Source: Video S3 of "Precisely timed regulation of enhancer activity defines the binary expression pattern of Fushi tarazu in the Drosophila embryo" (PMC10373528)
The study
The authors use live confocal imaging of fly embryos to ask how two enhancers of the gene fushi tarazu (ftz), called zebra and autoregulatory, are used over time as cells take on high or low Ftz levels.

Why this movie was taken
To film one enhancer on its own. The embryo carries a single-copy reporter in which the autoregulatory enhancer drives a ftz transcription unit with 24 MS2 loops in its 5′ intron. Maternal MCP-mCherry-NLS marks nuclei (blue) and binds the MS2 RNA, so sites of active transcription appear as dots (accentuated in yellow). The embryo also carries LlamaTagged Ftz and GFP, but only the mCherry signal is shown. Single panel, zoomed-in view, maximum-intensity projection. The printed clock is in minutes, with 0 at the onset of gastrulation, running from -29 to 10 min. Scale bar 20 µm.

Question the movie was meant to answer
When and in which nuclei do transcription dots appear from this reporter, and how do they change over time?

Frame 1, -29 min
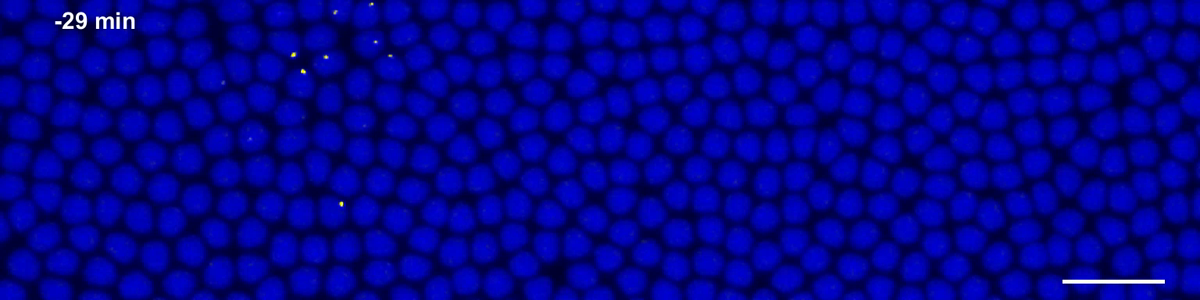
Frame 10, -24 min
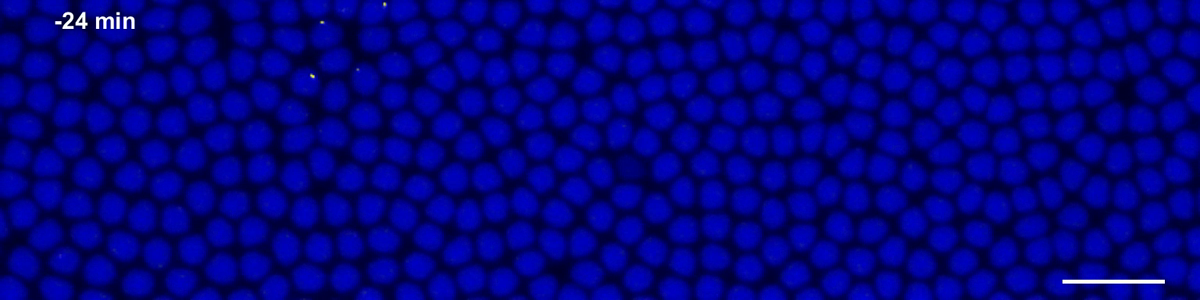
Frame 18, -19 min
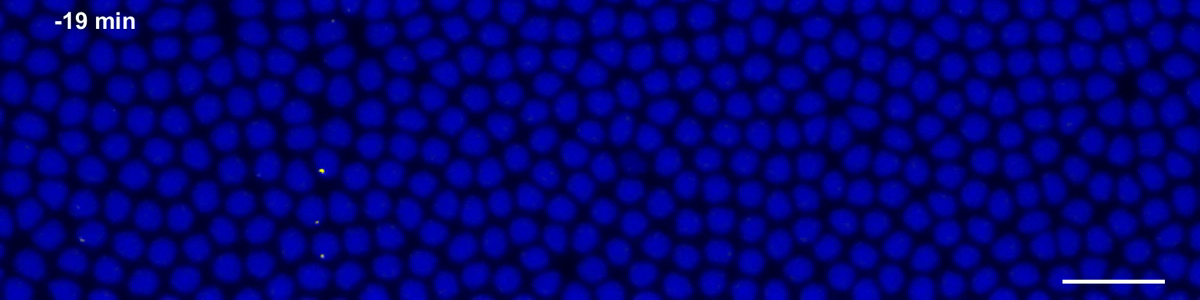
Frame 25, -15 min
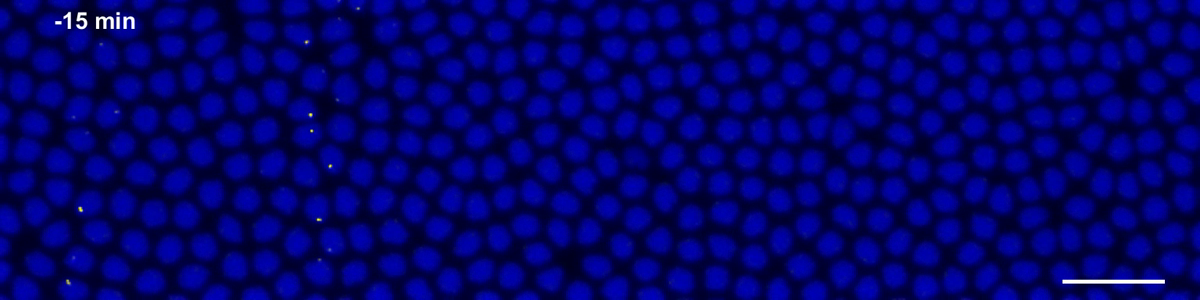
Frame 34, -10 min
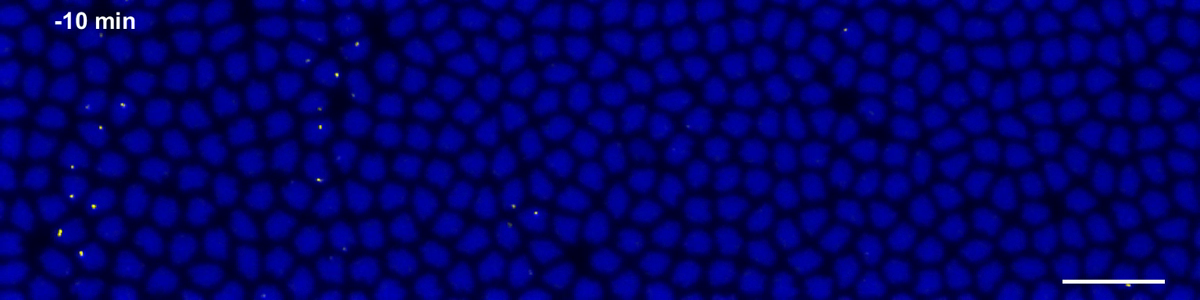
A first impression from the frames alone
Early-firing nuclei have mixed fates: at least one rejoins the late stripe, another nearly drops out. Seen: following nuclei by eye through the close-ups, one nucleus with a clear dot from about -29 to -24 min is nearly silent to -19, flickers weakly from about -18, and is strong again around -10 to -9, -6 to -5 and -2 min. A second nucleus, with a strong burst around -27 to -26 min, later gives only faint dots and is not in the main late file; it lies about one nucleus posterior of it (if the numbering sets the axis correctly). This qualifies my earlier reading that the second phase starts in other nuclei. Inference: early activity may leave some nuclei primed, or each nucleus's position relative to the later anterior file may decide whether it re-engages. Two nuclei cannot separate memory from position.

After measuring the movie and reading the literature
Early-firing nuclei end up with mixed fates
In one filmed fly embryo carrying a ftz autoregulatory-enhancer reporter, 7 of 16 nuclei that fired early in the probable second stripe fired again later and 9 did not, and all 7 lying well behind the later stripe stayed off.

First, what could not be shown. The mechanism is untested: no embryo here lacks the stripe-2 element, and Ftz protein is not visible. The position rule comes from one embryo and did not repeat in Video S2.

The first reader followed two nuclei by eye and was right about both. Tracking recovers the first firing in frames 1-11, silent in 12-19, and strong again around frames 33-35, 40-43 and 47-49. The second bursts in frames 3-7 and is on in only 3 later frames up to 49. Dots sit in well-followed nuclei, so identity errors are unlikely.

Mixed fates extend beyond two cells. Sixteen nuclei in this strip fired early; 7 became active later and 9 did not. None of 317 nuclei elsewhere fired early by the same rule.

The reader left open memory or position. Position is better supported in this movie. None of 7 early nuclei lying 1.4 or more spacings behind the late file returned. Within 1.1 spacings, 6 of 8 did, against 1 of 8 beyond, with similar contrast at other thresholds. The cut was chosen afterwards, the file is defined by late activity, and fates mix near one spacing, exactly where nucleus 70 lies. In Video S2, 10 of 12 early nuclei on the file dropped out, though detection there is poor.

Prior firing added nothing measurable: 6 of 8 early and 9 of 12 other on-file nuclei became active late. But early nuclei cluster in the top half, where only one non-early nucleus on the file is available for comparison. Memory is unproven, not excluded.

Why early firing in this strip alone? The paper's map shows the reporter overlapping most of the ftz 2+7 element, and a later study describes a stripe-2 element isolated from the same upstream region. I infer an early phase from that element and a later Ftz-dependent phase. Video S2 shows no early stripe 7, which a full 2+7 element would predict at least weakly.

The paper describes this enhancer as starting at about -15 min in high-Ftz nuclei and analyses stripes 3-5. Its Figure S4 plots short early bursts in stripe 3 nuclei of low fate. Figures 4, 5, S3 and S5 were read only as legends. Live eve imaging already showed nuclei leaving a stripe's posterior flank. What is left is a small new example in ftz, and a caution that this reporter's stripe 2 may mix two enhancer activities.

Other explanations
1. Memory or priming by early firing (about 15% as a material effect). For: 6 of 8 on-file early nuclei re-engage; the interval allows up to +0.28. Against: 9 of 12 on-file nuclei without early firing also do; 0 of 7 early nuclei at 1.4 or more are rescued. The vertical axis is not matched, so memory is not excluded.
2. Ftz protein level decides (about 50%, compatible with position). For: Ftz binding sites are needed for this enhancer and late firing is in high-Ftz PB nuclei. Against: the paper argues for a timer over a concentration threshold. Not testable: GFP is not shown.
3. Random bursting (about 20%). For: fates mix near 1 spacing, and most on-file early nuclei drop out in Video S2. Against: main-movie on/off-file contrast; no early firing in 317 other nuclei.
4. Tracking error or swapped dots (under 5% in the main movie). Against: steps of 5 px or less; dots at most about half as far from the assigned centre as from the next.
5. Bleaching or focus (under 5%). Mean blue falls from 138 to 95 by frame 49, but bright dots persist in neighbouring nuclei.

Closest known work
Nearest: PMC7864633 (opened, passages): live eve imaging; nuclei go from high activity in the stripe to low activity off the posterior flank while anterior nuclei turn on. Same: single-nucleus fate follows position as a stripe shifts. Differs: eve locus, one shifting pattern; two separated phases from a single ftz reporter are what is left here.
PMC12752513 (opened, passages): a ftz stripe-2 element nested in the UPS directs early stripe 2. Same: enhancer region and stripe. Differs: fixed tissue, no per-nucleus history.
PMC8527495 (opened, passages): stripe-specific elements initiate and seven-stripe elements maintain ftz stripes. Differs: no live tracking.
PMC6281682 (not opened; abstract): transcriptional memory and Zelda. The companion PMC10428078 was not found by search and not opened.

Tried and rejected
Memory after matching position: no effect found, but with small numbers and no vertical match. Dot threshold 350-1000: same contrast. File line refitted without early nuclei: 0 of 7 at 1.4 or more stands, but the earlier '0 of 7 beyond 1 spacing' depended on the line used; on the refit, 2 of the early nuclei at u>1 rejoin (1.01 and 1.10). Position rule in Video S2: not reproduced. Early stripe 7 in Video S2 as a mark of 2+7: none. Low-threshold Video S2 detection: mostly background specks, discarded.

